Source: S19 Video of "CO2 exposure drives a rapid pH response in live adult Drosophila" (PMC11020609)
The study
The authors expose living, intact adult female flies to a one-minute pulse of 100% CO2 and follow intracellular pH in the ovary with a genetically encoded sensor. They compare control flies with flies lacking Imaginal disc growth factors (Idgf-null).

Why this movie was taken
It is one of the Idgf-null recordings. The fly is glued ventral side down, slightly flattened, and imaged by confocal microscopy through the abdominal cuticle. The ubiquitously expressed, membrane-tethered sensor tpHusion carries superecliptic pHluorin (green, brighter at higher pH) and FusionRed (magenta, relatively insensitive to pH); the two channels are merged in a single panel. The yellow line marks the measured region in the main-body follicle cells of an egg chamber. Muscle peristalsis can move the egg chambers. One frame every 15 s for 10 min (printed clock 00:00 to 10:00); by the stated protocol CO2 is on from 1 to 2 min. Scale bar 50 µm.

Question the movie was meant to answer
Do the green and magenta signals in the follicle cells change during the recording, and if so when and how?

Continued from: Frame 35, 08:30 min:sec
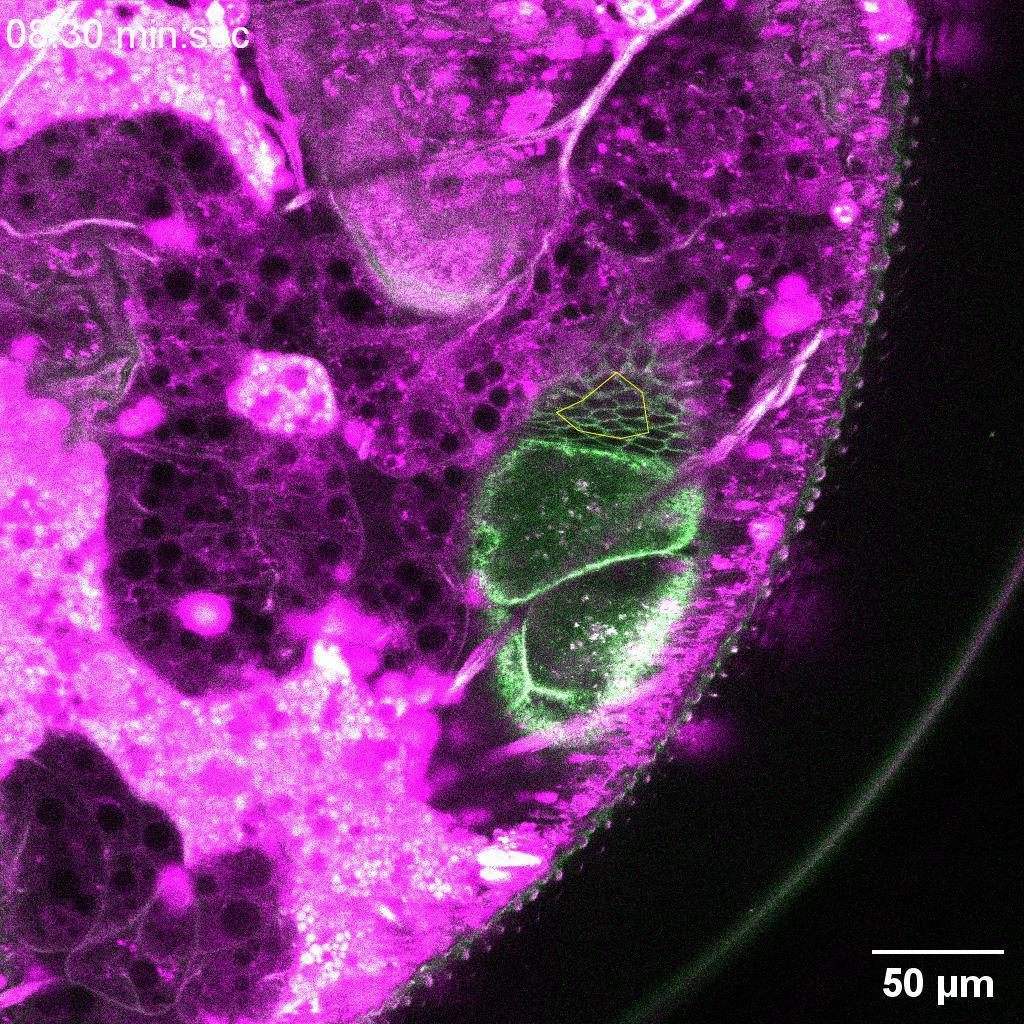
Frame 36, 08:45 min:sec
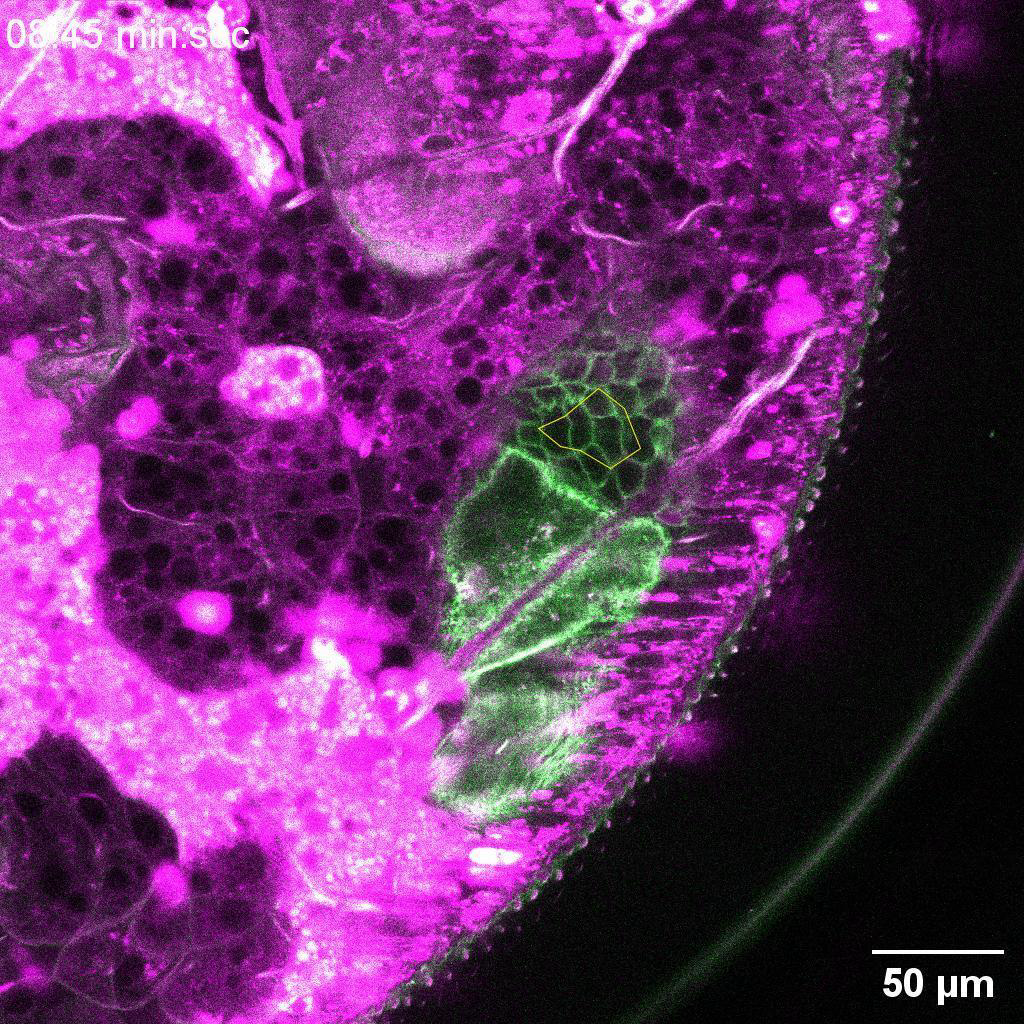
The egg chamber springs back from the strong pull at 08:30, with no clear change in follicle-cell pH. The boundary between the two probable nurse cells returns by roughly 25 µm, and the germline end refills the dark gap behind it. Meanwhile the tapering structure retracts another 10 to 15 µm, opposite to this movement, so the two are probably not driven by one shared pull. Relaxation of ovarian muscle is a likely explanation, with elastic recoil of surrounding tissue another.

The flattened follicle-cell cap opens into large polygons, some now stretched along the chamber's length. Such reversal within 15 s supports compression plus scan-time distortion, not remodelling. The oblique strand again holds its place while the germline slides beneath it, favouring a trachea or muscle outside the ovary.

Follicle-cell borders still lean toward pHluorin nearly seven minutes after gas-off. The pale patches at the germline end coincide with grazed or overlying tissue, so they are not good evidence of renewed acidification.

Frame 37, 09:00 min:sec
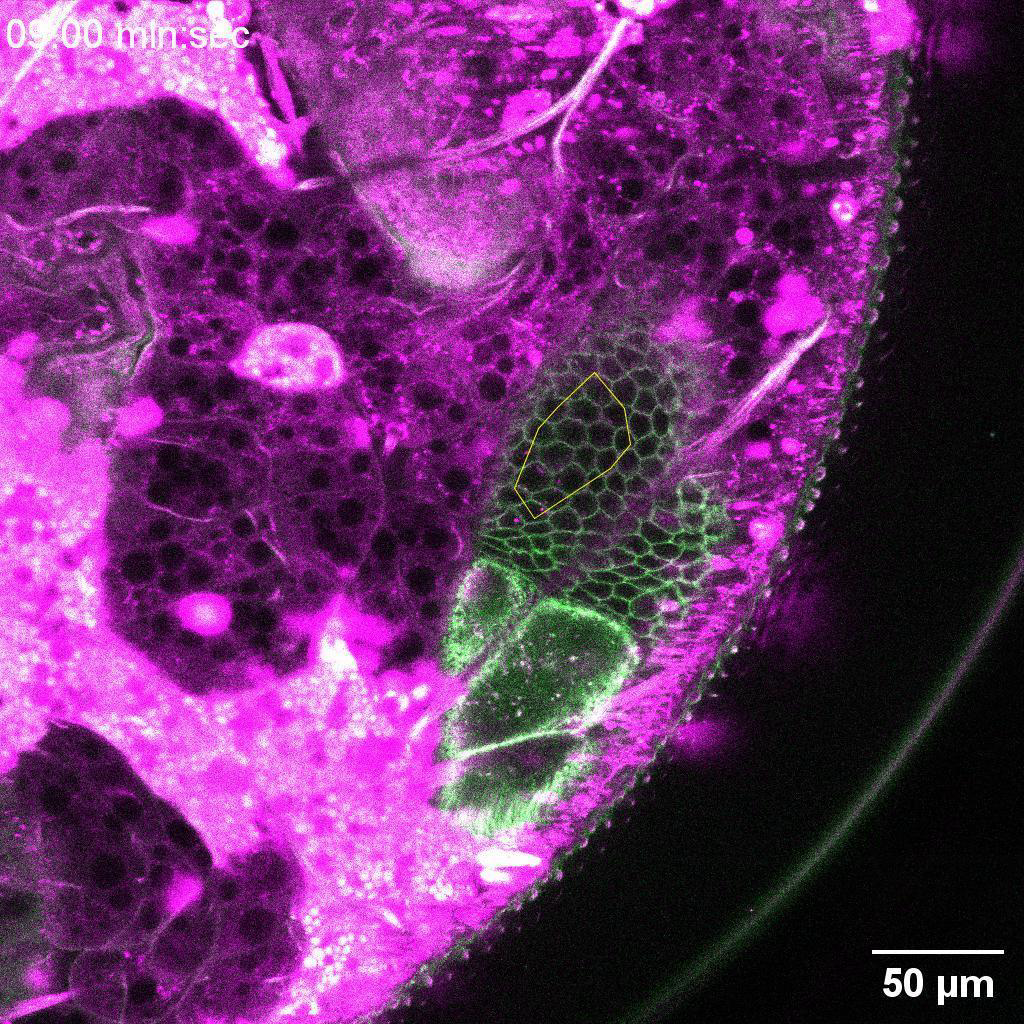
The egg chamber finishes recoiling and brings a broad sheet of follicle cells back into the plane, with their pH apparently unchanged seven minutes after gas-off. The boundary between the probable nurse cells moves a further 30 to 35 µm away from the tapering structure, which fits continued relaxation of ovarian muscle or elastic recoil. Regular polygons replace the stretched cells of 08:45, so the strong pull caused no visible lasting disruption of the epithelium. Rows next to the large compartments are still flattened, probably by residual movement during the scan.

Borders in the enlarged outline lean modestly toward pHluorin, as they did around 08:00. They look paler than at 08:45, but the outline now samples more cells, farther from the germline end, where the balance has been weaker since early recovery. Sampling or depth therefore explains the difference better than renewed acidification.

The tapering structure shifts sideways by about 15 µm, and the oval body beside the fat body flattens, so movement outside the ovary continues too.

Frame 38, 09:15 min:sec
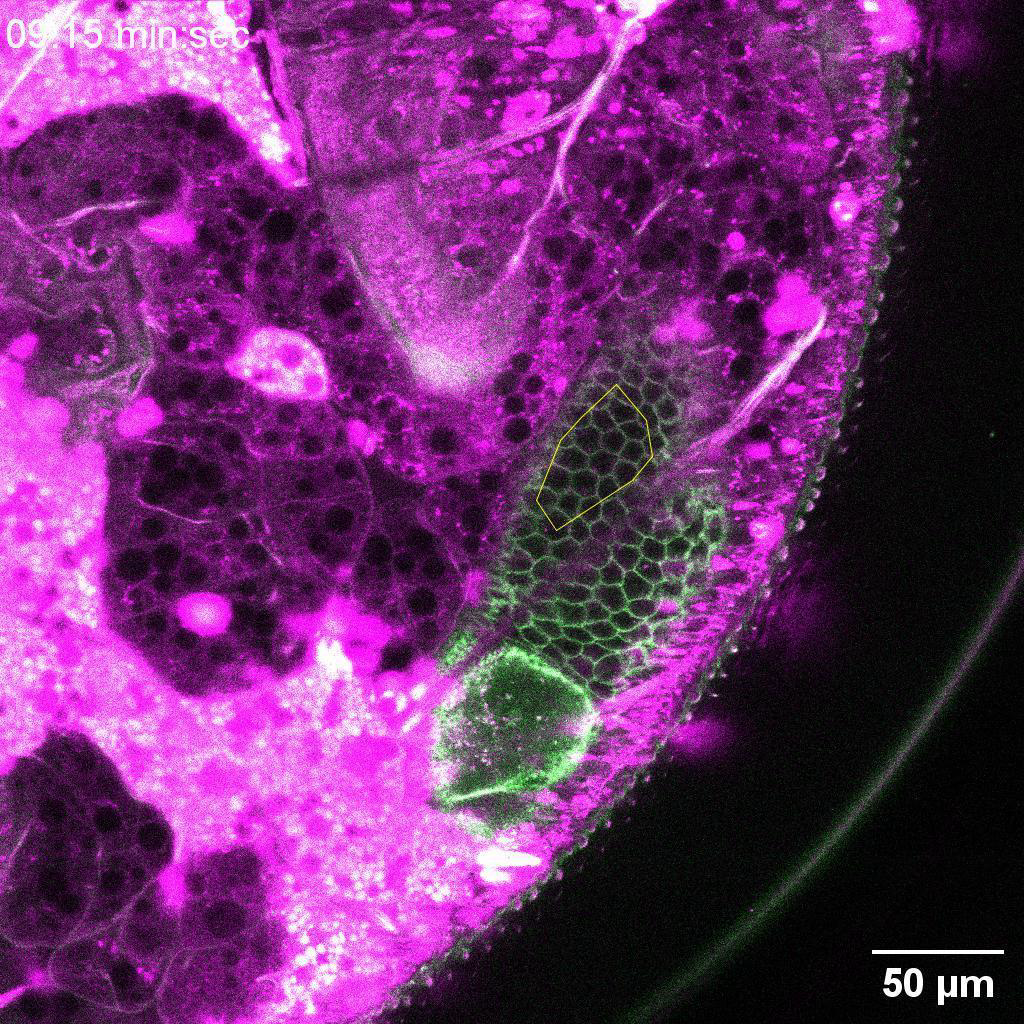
The follicle cells hold their regained pH, and the main event is now a push from the tapering structure. Its tip advances roughly 35 to 40 µm into the fat body, more than reversing its recent retractions. A fine branch along it, probably a trachea, looks straighter and longer, and the slack strands around the tip at 09:00 are no longer visible. This suggests extension of a tracheated, contractile organ, possibly gut, though sliding into the plane could contribute.

The measured follicle cells shift about 10 µm away from the tip, and the boundary between the probable nurse cells moves 15 to 20 µm the same way. Displacement by the advancing organ may therefore add to ovarian relaxation or recoil. The flattened rows beside the germline are open polygons again, so that deformation also reverses.

Measured borders still lean modestly toward pHluorin, with the stronger lean nearer the germline preserved, giving no clear sign of renewed acidification.

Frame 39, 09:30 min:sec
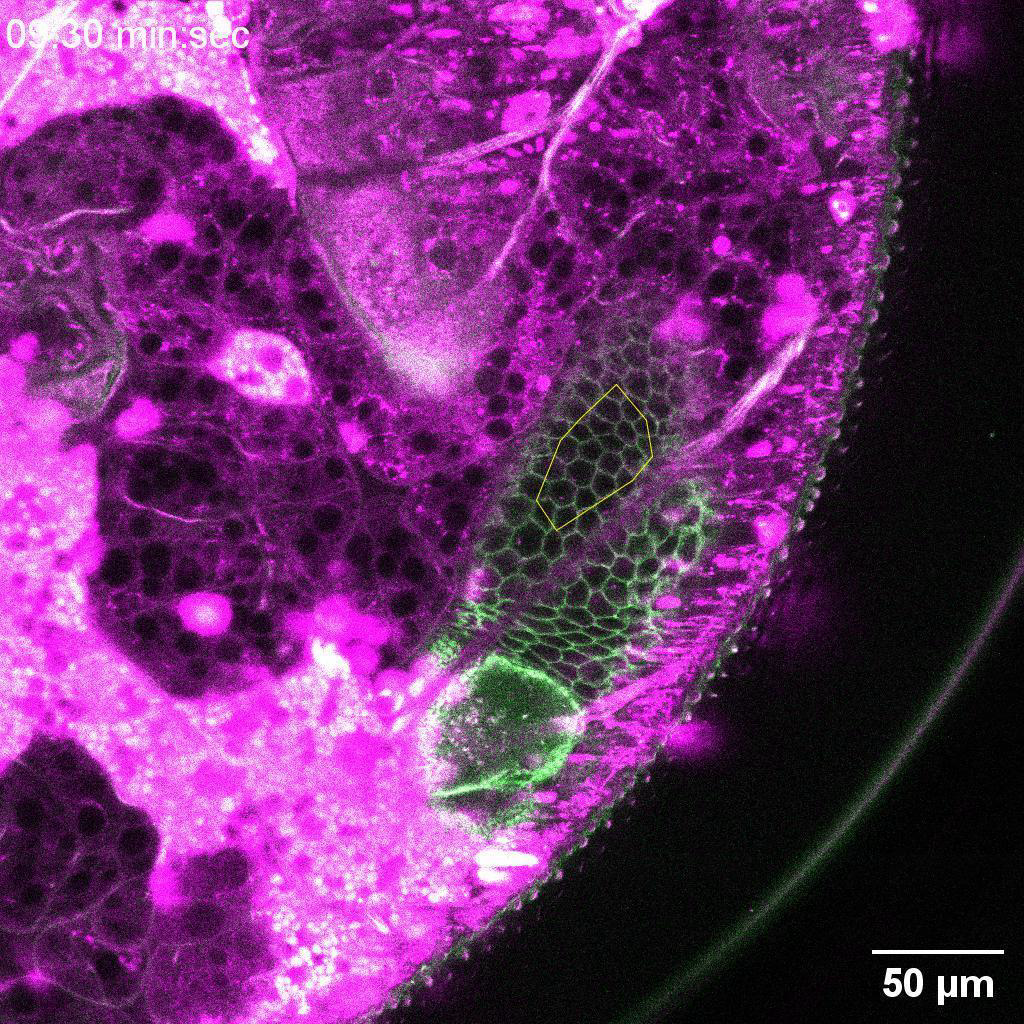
The follicle cells keep their regained pH seven and a half minutes after gas-off, while the internal organs slide together against the body wall. The egg chamber's germline end, the fat-body lobes, the oval body and the tip of the tapering structure all shift about 5 to 7 µm in the same direction, away from the nearby cuticle, which hardly moves. A broad pull, such as body-wall or gut contraction moving the abdominal contents, fits this better than ovarian muscle alone. A bright rounded cell or body overlying the fat body stays put as the lobe moves past, so it is probably attached to the body wall. The tapering structure stays extended.

Follicle-cell rows beside the large germline compartment flatten again, probably through movement during the scan, while the measured cells remain regular polygons. Their borders still lean modestly toward pHluorin. Parts of the compartment's rim turn paler, but grainy or strand-like tissue overlaps there, making local overlap or a grazed section likelier than renewed acidification.

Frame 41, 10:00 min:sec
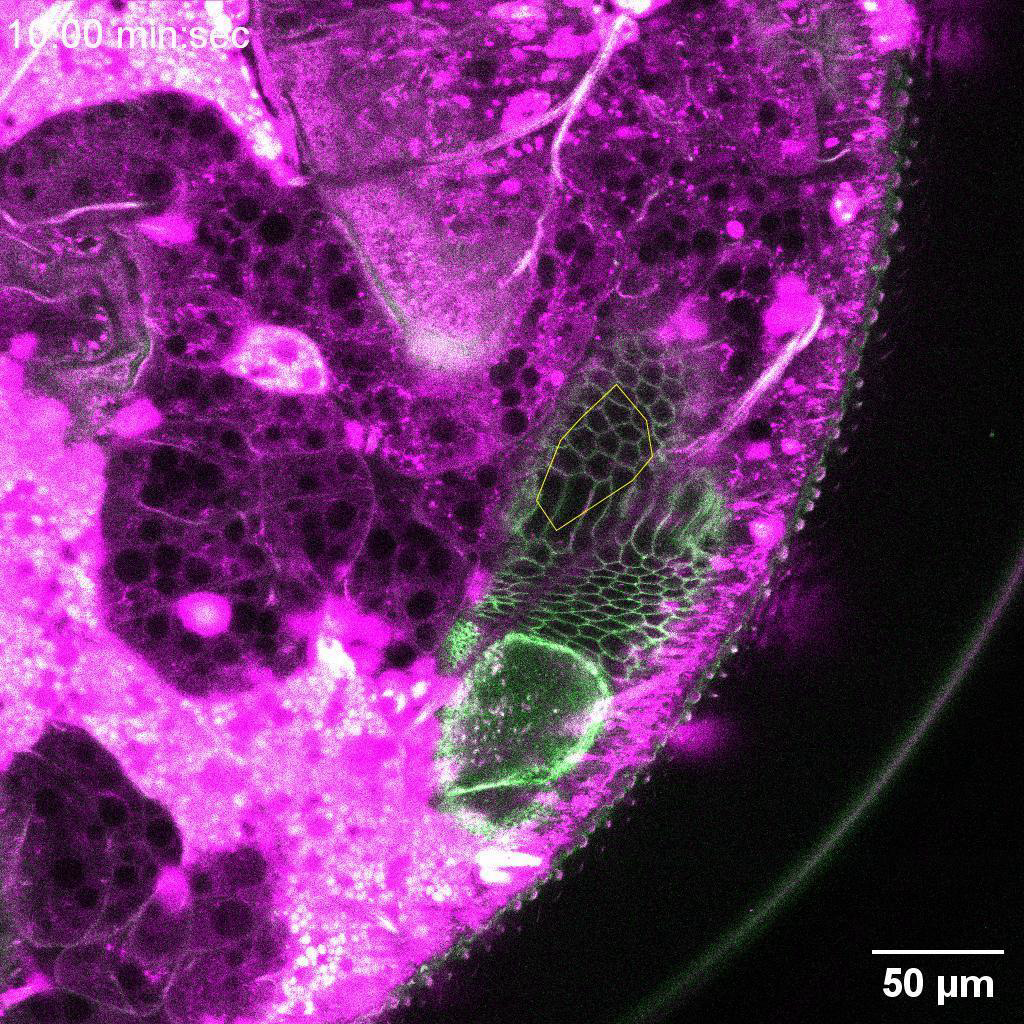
The follicle cells end the recording holding their regained pH, eight minutes after gas-off, while organ movement continues. Measured borders still lean modestly toward pHluorin at 09:45 and 10:00, with no measurable drop in reporter balance even as movement distorts the cells again, so there is no sign of renewed acidification.

The large germline compartment looks shortened at 09:45, then regains its height by 10:00, when adjacent follicle-cell rows are flattened and those in or near the outline stretched. Such abrupt, opposite distortions fit movement during scanning. Fat-body lobes and the oval body shift about 5 to 10 µm toward the cuticle, reversing 09:30, while the tapering structure retracts about 10 µm, consistent with muscle-driven rocking.

Overall, pHluorin relative to FusionRed in the measured cells fell to a quarter of its start by 01:45, turned upward by 02:15, regained its start near 05:00 and levelled slightly above it near 06:45. FusionRed dimmed far less and returned. Idgfs are therefore not required for acidification or for return to about the starting balance; any difference in rate needs matched controls.

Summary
CO2 probably reaches the ovary through the tracheae, enters cells, and releases protons as it is hydrated. The acid load quenches pHluorin at follicle-cell borders, while FusionRed shows that the membranes remain in view. At 00:00 the epithelium is at rest and pHluorin outlines the honeycomb. pHluorin falls sharply at 01:00 to 01:15 and reaches its lowest level, about a quarter of its starting balance with FusionRed, by 01:45 to 02:00. Recovery starts by 02:15, soon after gas-off at 02:00, though it is hard to see by eye before 03:00, when the cells are about half recovered. The starting balance is regained near 05:00 and levels slightly above it near 06:45. CO2 washout and acid export probably both contribute, but the movie cannot separate them. The nurse-cell compartments follow a similar course, and fat body shows a smaller dip, so the acid load is widespread. The abdominal wall bulges about 6 µm outward around gas-off and settles by about 04:15. Muscle contractions shift the organs throughout and pull the egg chamber about 50 µm at 08:30. The epithelium is again regular in the measured region at 09:00, with no visible lasting damage, and the regained pH is held to 10:00.

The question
Yes, both signals change, but very unequally. In the measured follicle cells pHluorin drops by about 80%, is lowest at 01:45 to 02:00, turns up by 02:15, and returns over the next three minutes. FusionRed keeps outlining the cells, but it also dims by about a quarter and recovers roughly in step. Depth, signal crossing between channels or mild pH sensitivity could cause that; FusionRed changed little with pH in calibrated wing discs (PMC7021318). Their ratio falls by about 75%. The best evidence is 00:00, 01:15, 01:45, 02:30, 03:00 and 05:30. The frames around 01:00, 08:30 and 10:00 are less reliable because of movement. These values come from the merged display, so absolute pH needs the original channels and calibration; an effect of losing Idgfs needs matched controls.

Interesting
First, follicle cells seem to overshoot their starting balance, by about 15 to 20% from 06:45 to the end, with FusionRed back at its starting strength. Acid export during and after CO2 exposure could leave excess bicarbonate. Two control flies of the same study also ended above their start, and of two other Idgf-null flies one did and one did not, so this is not obviously tied to Idgfs. Confidence is moderate at most, because depth, sampled cells and reporter bleaching differ; motion-corrected ratios and exporter inhibition would test it.

Second, reporter balance differs between tissues at rest. Fat body is already FusionRed-dominated at 00:00, while nurse-cell rims are rich in pHluorin. Fat body still dips with CO2, and its balance is near its start by 03:45, before the follicle cells. Resting pH, reporter processing, depth, autofluorescence or the DsRed marker carried by this strain could set the balance. In situ pH calibration and sensor-free flies would help.

Third, CO2 probably relaxes body muscle. The abdominal wall bulges from 01:30, peaks at 02:00 to 02:15 and is nearly back by 04:15, while the tip of the tapering structure swings about 40 µm by 02:30 and returns by 04:30. A control fly and another Idgf-null fly show a similar outward bulge of about 5 to 6 µm. Confidence is moderate for a gas effect and low for its cause, since muscle tone was not measured, gas flow could press on the fly, and some organ movement preceded CO2. Air, nitrogen and CO2 pulses with muscle calcium imaging would separate these.

